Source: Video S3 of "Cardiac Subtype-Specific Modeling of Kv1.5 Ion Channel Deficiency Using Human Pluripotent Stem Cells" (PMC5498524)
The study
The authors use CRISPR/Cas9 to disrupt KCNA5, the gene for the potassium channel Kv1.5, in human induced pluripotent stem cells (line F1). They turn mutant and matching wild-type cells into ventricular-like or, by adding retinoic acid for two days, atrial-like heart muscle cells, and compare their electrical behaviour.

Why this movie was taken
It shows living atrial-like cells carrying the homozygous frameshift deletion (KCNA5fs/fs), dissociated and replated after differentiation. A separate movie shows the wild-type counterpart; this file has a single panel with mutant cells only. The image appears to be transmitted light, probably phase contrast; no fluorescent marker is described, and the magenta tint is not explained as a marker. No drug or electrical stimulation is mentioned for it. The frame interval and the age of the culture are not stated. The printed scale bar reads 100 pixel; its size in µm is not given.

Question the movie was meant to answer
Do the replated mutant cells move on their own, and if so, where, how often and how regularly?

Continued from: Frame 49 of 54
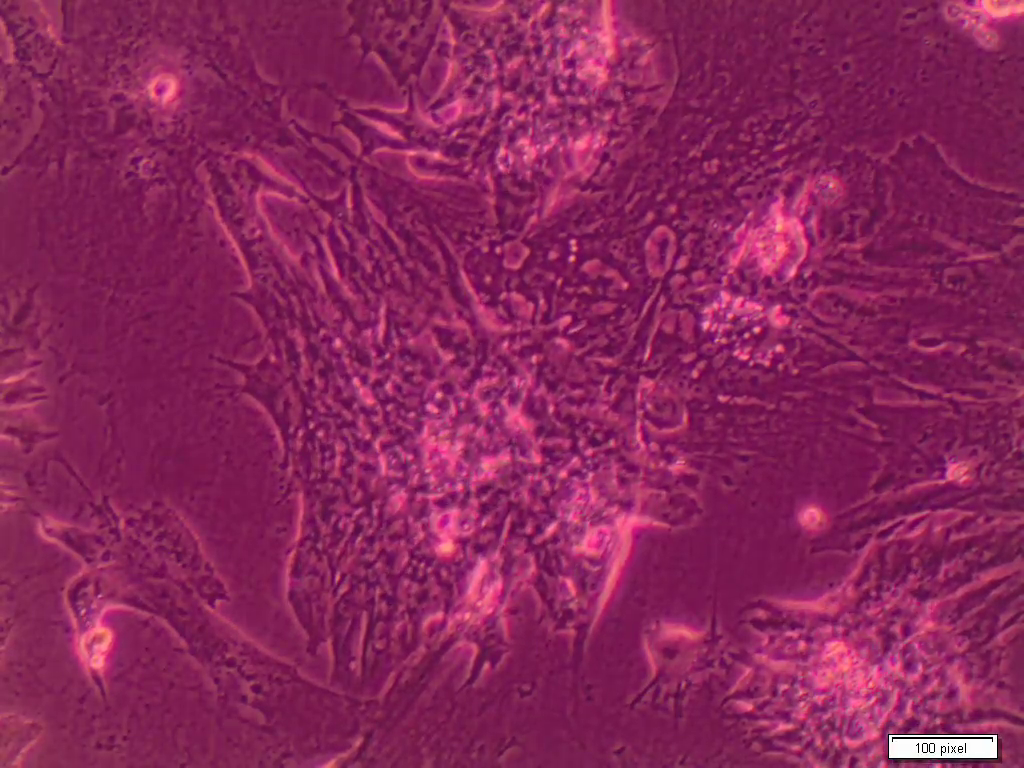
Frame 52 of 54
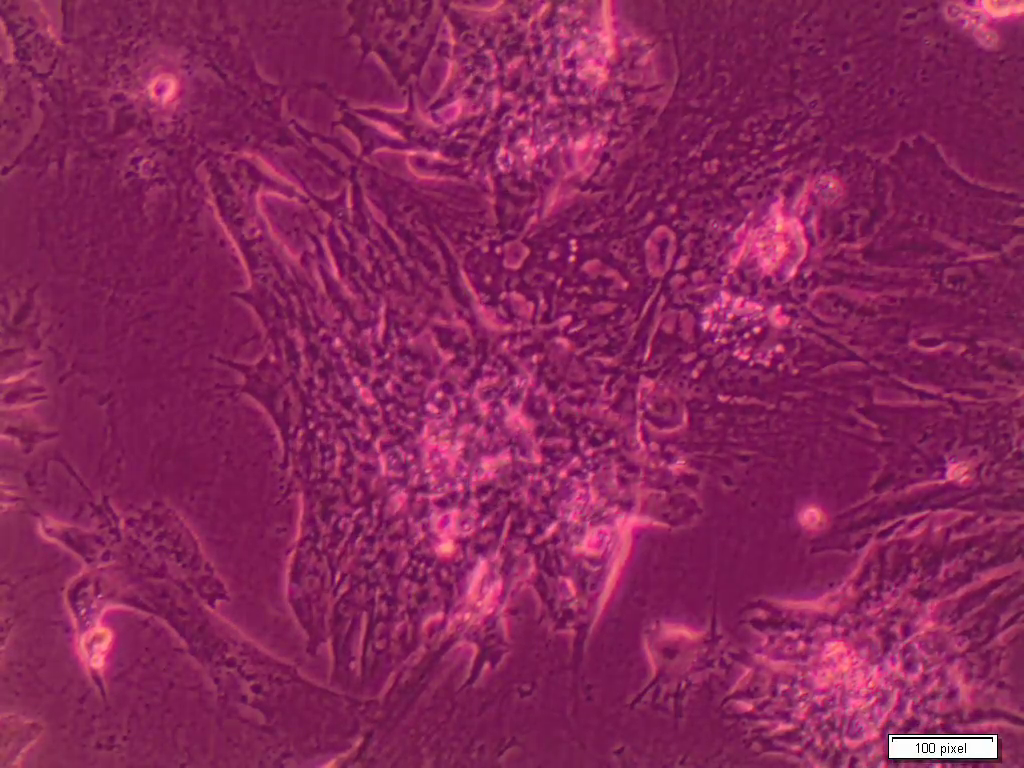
The central patch is at rest after its third beat. The bright body in the lower core, the thin cells along the upper border and the refractile cell beside the taut edge make at most a trace of further outward settling and then hold. The upper and lower-right clusters are at rest too. Calcium is probably low and few cross-bridges are pulling, while any drift of the membrane toward threshold stays invisible here.

The patch is now 11 frame steps past its third onset without an early twitch, just as it was quiet at this stage after the second. With pulls beginning near frames 1, 21 and 41, these KCNA5fs/fs cells beat spontaneously and fairly regularly, though two intervals are a small sample.

The upper and lower-right clusters rested and contracted with the patch in every beat, each toward its own middle, so they contain working muscle of their own and are probably electrically coupled to it. Whether losing Kv1.5 changes the rate or the length of the twitch needs real timing and wild-type cells.

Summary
The replated KCNA5fs/fs cells form clusters anchored to the substrate at their edges, and these clusters beat together. The central patch, the upper cluster and the lower-right cluster each draw in toward their own middles three times, with a small refractile cell group at the lower left twitching alongside. The pulls begin at about frames 1, 21 and 41 and peak near frames 4, 24 and 44, when the thick core has lost roughly 6% of its projected area and each neighbouring cluster about 5%. Shortening takes two to three frame steps, the rounded top a little under three, and most of the recoil three to four (frames 5–8, 25–29, 45–49). The tissue then rests for about a dozen steps. Frame 1 already shows the start of the first pull.

In heart muscle generally, a depolarisation lets calcium in, more is released from the sarcoplasmic reticulum, and myosin pulls until calcium is cleared. Gap junctions probably spread the impulse here, though neither voltage nor calcium was imaged.

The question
Mostly answered. The mutant cells move on their own: no stimulus is described, and each contraction reverses fully while rounded cells on bare substrate stay still, which excludes stage drift. Movement occurs in every large cluster in view. Beats are about 19.6 and 20.2 frame steps apart and nearly equal in depth, so the rhythm looks regular, but two intervals are a small sample. Without the frame interval, no rate in beats per minute can be given.

The separate wild-type movie also shows spontaneous, regular contractions, about 10 to 11 of its frames apart. If both movies were recorded at the same frame rate, which is not stated, the mutant field beats about half as often. One field of each, with different cell density, cannot assign this to Kv1.5.

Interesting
First, the clusters keep time together although thin cells or apparently bare substrate lie between them. Motion starts in the lower part of the patch, the lower-right cluster and the lower-left group, and reaches the upper cluster about half a frame step later, in the same order in all three beats. The synchrony is certain; an impulse entering from the lower side is a guess, because differences in load could also stagger the motion. In culture, cardiomyocyte networks joined only by fibroblasts can synchronise [PMC3123623]. Calcium imaging with connexin 43, troponin T and vimentin staining, followed by cutting the bridges, would test the route.

Second, the mutant tissue spends about 27% of each cycle at more than half of its shortening, against about 17% in the wild-type movie, a comparison that does not need the frame interval. Delayed repolarisation is one explanation. However, blocking I_Kur in stem-cell-derived atrial-like cells lengthened the action potential by tens of milliseconds in one study [PMC4403042] and by only about 5 ms in another [PMC7399090]. Tissue thickness, load and beating rate could matter as much. I am confident of the measurement and have little confidence in the cause; voltage, calcium and motion recorded at the same pacing rate would separate these.

Third, the small lower-left group relaxes about one to two frame steps before the large clusters although it starts with them. Lighter load or different cell types could explain this. Traction force microscopy followed by staining would help.

